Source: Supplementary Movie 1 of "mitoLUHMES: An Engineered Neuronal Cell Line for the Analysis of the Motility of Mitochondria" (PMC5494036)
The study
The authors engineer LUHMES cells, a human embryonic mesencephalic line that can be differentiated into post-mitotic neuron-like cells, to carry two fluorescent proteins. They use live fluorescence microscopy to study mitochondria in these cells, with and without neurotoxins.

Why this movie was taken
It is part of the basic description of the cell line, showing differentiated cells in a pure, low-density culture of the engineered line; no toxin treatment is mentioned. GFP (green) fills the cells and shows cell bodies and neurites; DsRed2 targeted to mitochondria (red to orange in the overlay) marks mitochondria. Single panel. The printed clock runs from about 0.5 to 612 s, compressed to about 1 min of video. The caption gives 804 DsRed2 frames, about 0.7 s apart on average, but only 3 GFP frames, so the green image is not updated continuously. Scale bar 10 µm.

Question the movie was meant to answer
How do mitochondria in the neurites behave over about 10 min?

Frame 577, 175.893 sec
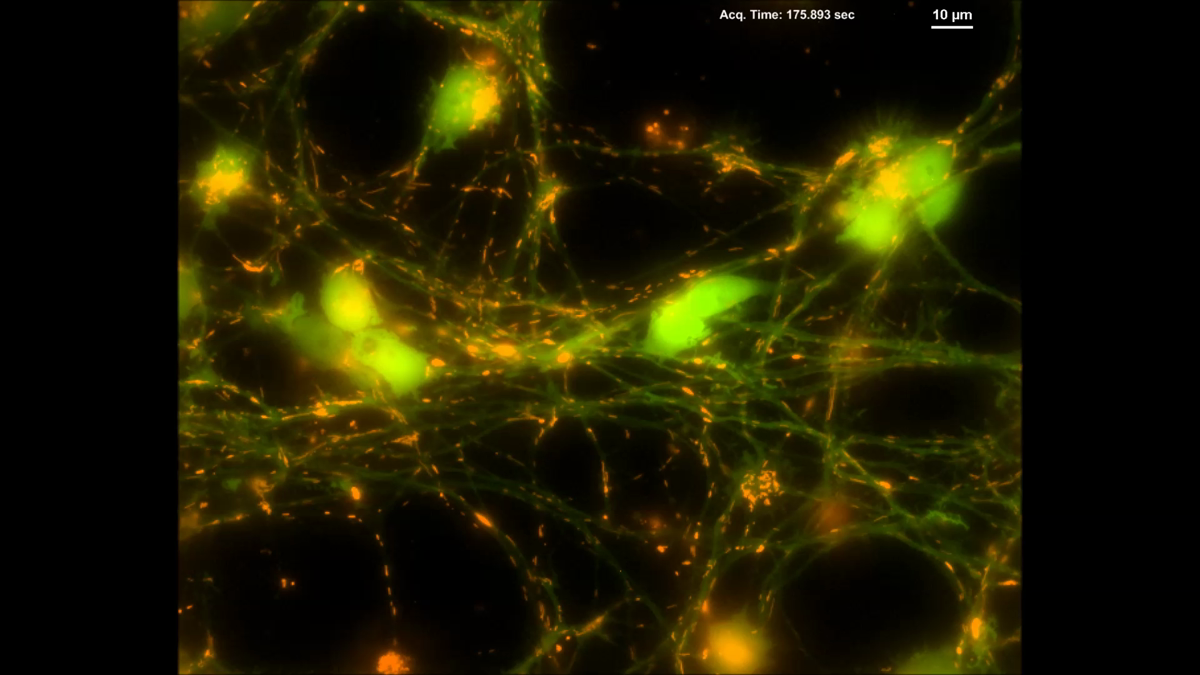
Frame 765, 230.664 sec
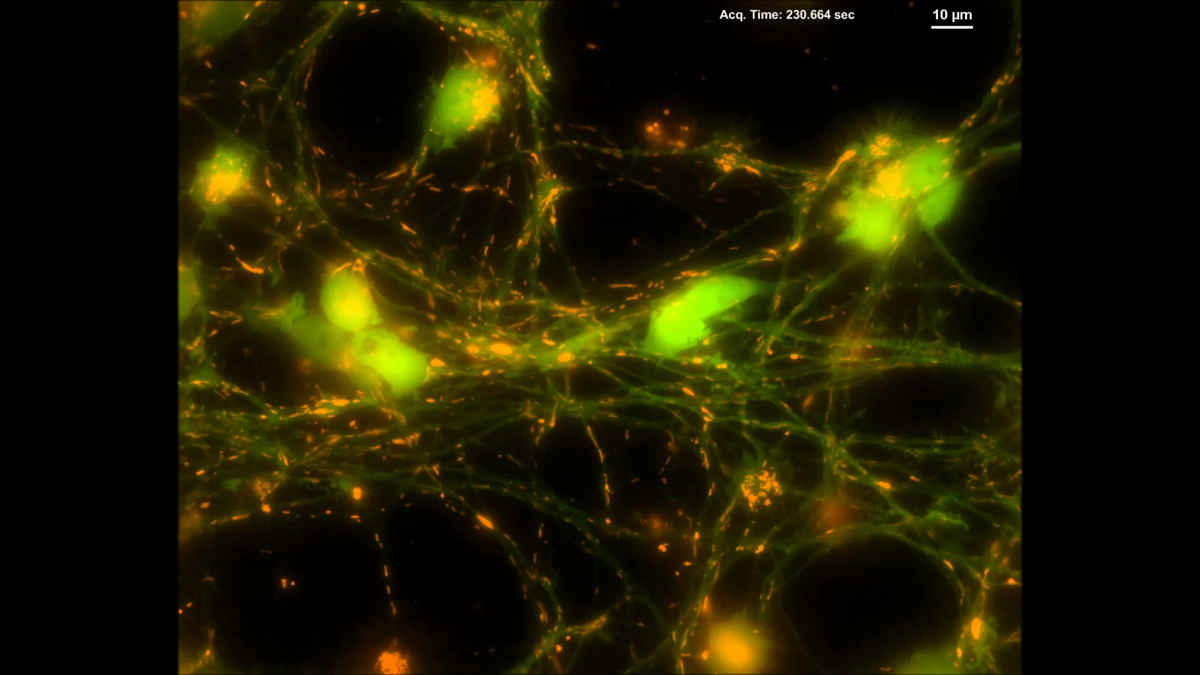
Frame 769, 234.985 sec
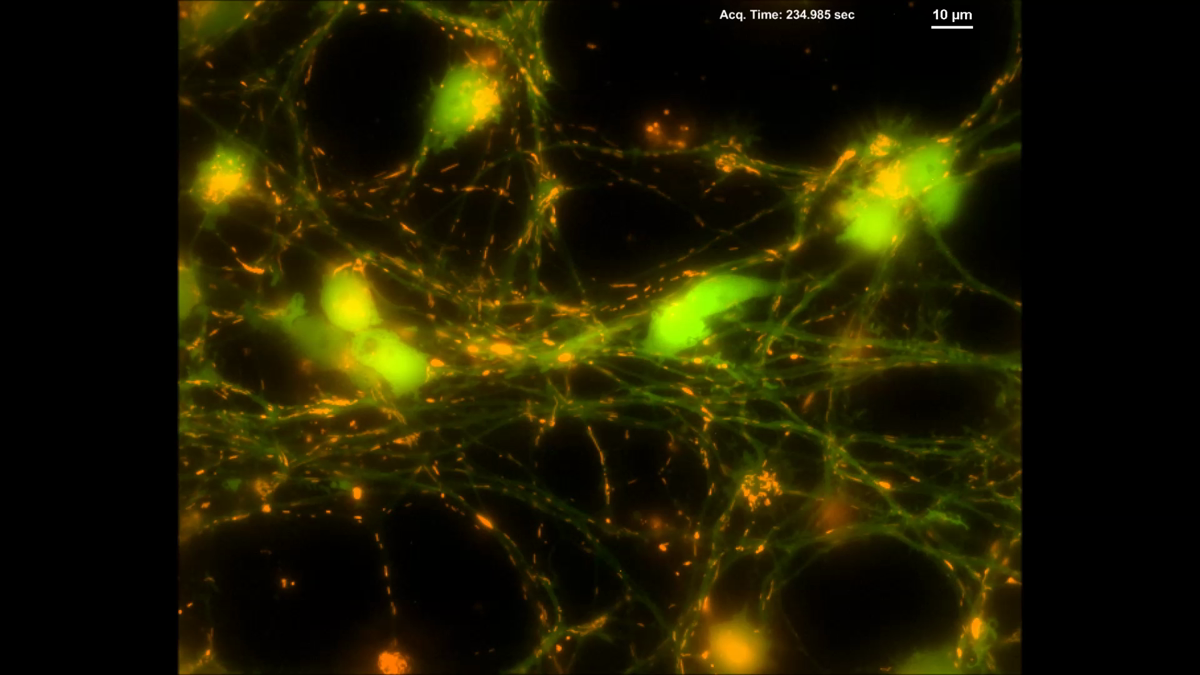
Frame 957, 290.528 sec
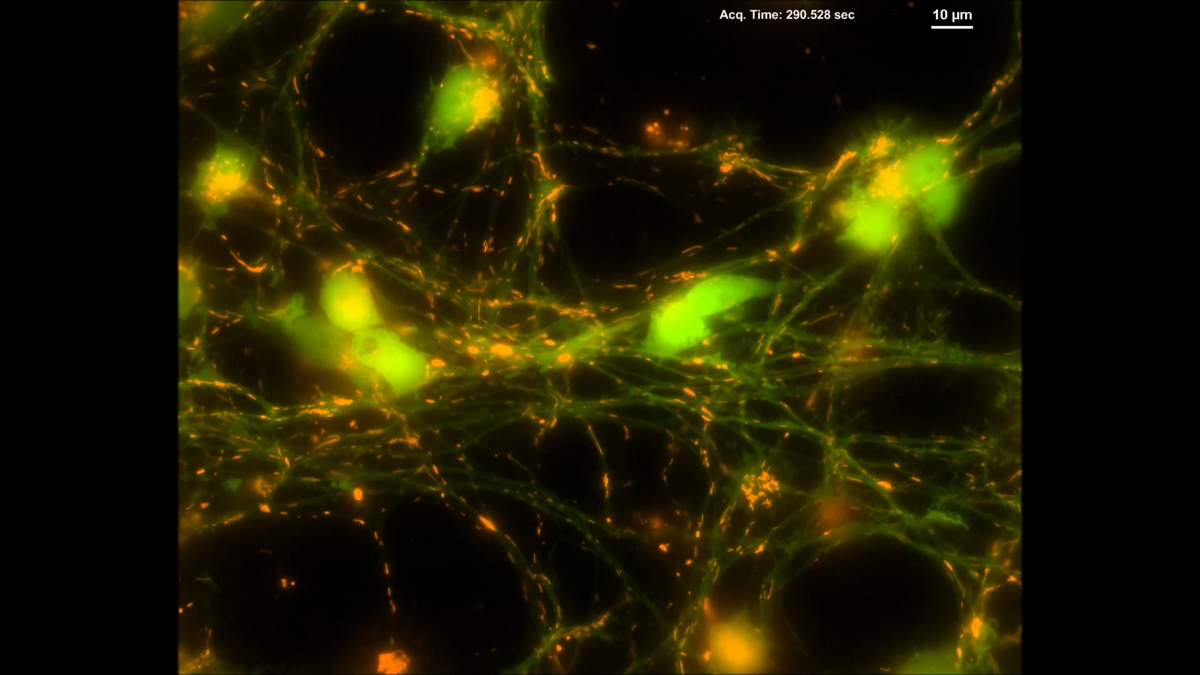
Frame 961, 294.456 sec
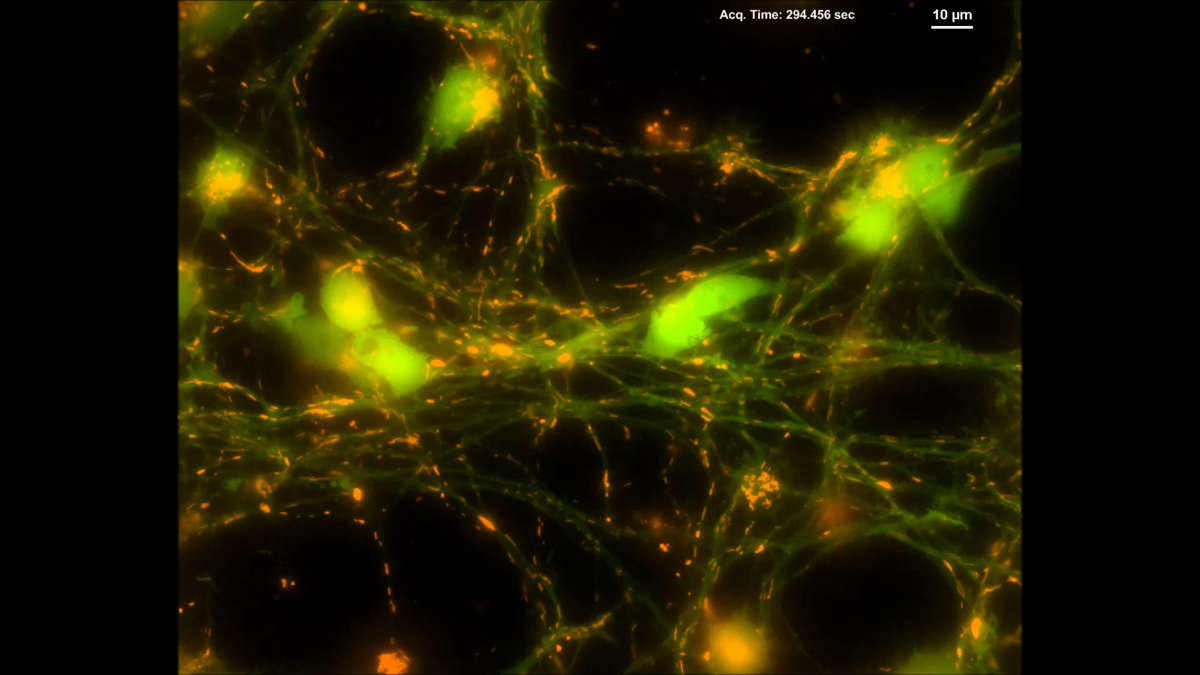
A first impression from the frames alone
One process carries repeated fast mitochondrial runs almost all in one direction. Seen: the notes record conspicuous runs toward the clump starting at about 130, 305, 442, 457 and 595 s. Movements the other way were few and faint. Elsewhere in the same field, rods shuttle back and forth. Established knowledge: axons have uniform microtubule polarity, and transport is usually bidirectional. Inference: strong one-way flux in one process of a culture with no net depletion needs a source or sink outside the resolved path. This could be an axon still loading mitochondria, a retrograde return stream, or unseen return traffic in the bundle. The number of runs is small.

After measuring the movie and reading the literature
Big mitochondria go one way, small ones return
Along one thin bundle of nerve-cell processes, all the brightest mitochondria we tracked ran the same way during ten minutes, while shorter, dimmer ones ran back, so the traffic looks more one-way than it is.

What cannot be tested comes first. This dense culture does not show which cell owns the path, its microtubule polarity, or whether it is one axon. The faintest return traffic is below detection. The claim therefore covers one path in one movie.

The first reader saw mitochondria run repeatedly toward the multi-soma clump and took this as nearly one-way transport. I traced the path for about 108 µm and made a kymograph. All five reported runs are real, and others were missed. Four mitochondria cross more than 100 µm at 1.06-1.19 µm/s with hardly a pause. Drift, bleaching and repeated frames do not explain them.

The one-way character depends on brightness. A direction-symmetric count gives 7.0 crossings toward and 0.6 away per gate for bright organelles, but 9.1 and 6.3 for faint ones, with almost none in a scrambled control. Of the tracked segments, 12 of 16 toward and 0 of 17 away are bright; merging possible repeats gives 9 of 13 and 0 of 15. In the middle of the path, where moderately bright test spots were recovered 74% of the time, the count is still 8-9 toward and 1-2 away. The reader's refuting test is thus met at the ends but not in the middle.

The away stream is shorter (1.93 vs 2.89 µm). This holds in a band of similar brightness (p=0.034), though brightness is not fully equal there. Speed does not separate the streams: 1.30 vs 1.06 µm/s, p=0.056, and 6 of 17 away segments are slower than the toward median. The paper reports anterograde mitochondria as longer and slower, retrograde as shorter and faster, and Movie 5 shows a small, dim retrograde one. By length, the bright stream is probably anterograde and passes the clump. That is inference, and the paper's net flux points the other way.

The process is probably not single: above the tract the long runs separate onto at least two strands. None of 11 other paths matches the bias, and two of 11 hint at a similar bright-dim split, so this may be the most striking path of many.

The nearest opened work is the source paper, which reports the size difference but not this path. Hippocampal work warns that short recordings misrepresent two-way traffic (PMC4865487). I judge this a new case of a known kind. Sparse labelling with a polarity marker would settle it.

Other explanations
1. Several neurites share the bundle and the away tracks belong to others (about 50% that it contributes; not exclusive). For: at least two strands above the tract; away tracks cluster at the two ends. Against: below the tract some away tracks lie within about 1 px of the long runs.
2. Truly unbalanced axon, e.g. still loading (about 20%). For: 8-9 : 1-2 in the middle. Against: ten minutes, one path, faint return traffic poorly detected, no mass balance.
3. Retrograde stream into a parent soma in the clump (about 25%). For: the path reaches the clump edge; paper's net flux is retrograde; speeds do not separate the directions. Against: the paper's length relation is the reverse.
4. Most striking path picked from many (about 20% as full explanation). For: 11 other paths vary, some biased either way. Against: 0 of 11 reach this bias at threshold 12.
5. Drift, splicing or bleaching (<2%): a check.
6. Dim away objects are DsRed2-bearing lysosomes or mitophagy bodies (about 15%): untested, no lysosome marker.

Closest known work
Nearest: PMC5494036 (opened, source): same cells, anterograde longer and slower, retrograde shorter and faster, but net retrograde excess. Left as new: one path where the bright traffic is almost all one way. PMC4865487 (opened, passages): mouse hippocampal axons, photoswitched mitochondria, 0.61 and 0.55 µm/s; says segments under 150 µm watched 10 min or less may misrepresent two-way traffic. PMC3876979 (opened, passages): anterograde traffic and long mobile mitochondria increase with impulse activity in mouse nerve; different species and stimulus. PMC4016665 (opened, passages): MitoDsRed2 kymographs in midbrain dopaminergic axons; passages seen do not give size by direction. PMC7896009 (opened, passages): zebrafish retrograde transport; no size or flux comparison in passages seen. Schildknecht 2009 known only through the source.

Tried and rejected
Drift, bleaching, duplicated frames. Random detection (scrambled null). Direction-dependent sensitivity: injected amplitude 20 and 40 spots recovered about equally both ways; faint-spot recovery includes chance hits on real tracks. Length difference as a pure brightness effect: weakened, not excluded, since the matched band still differs in amplitude. Double counting of organelles: merging did not change the result. Searches found no closer single-neurite report.

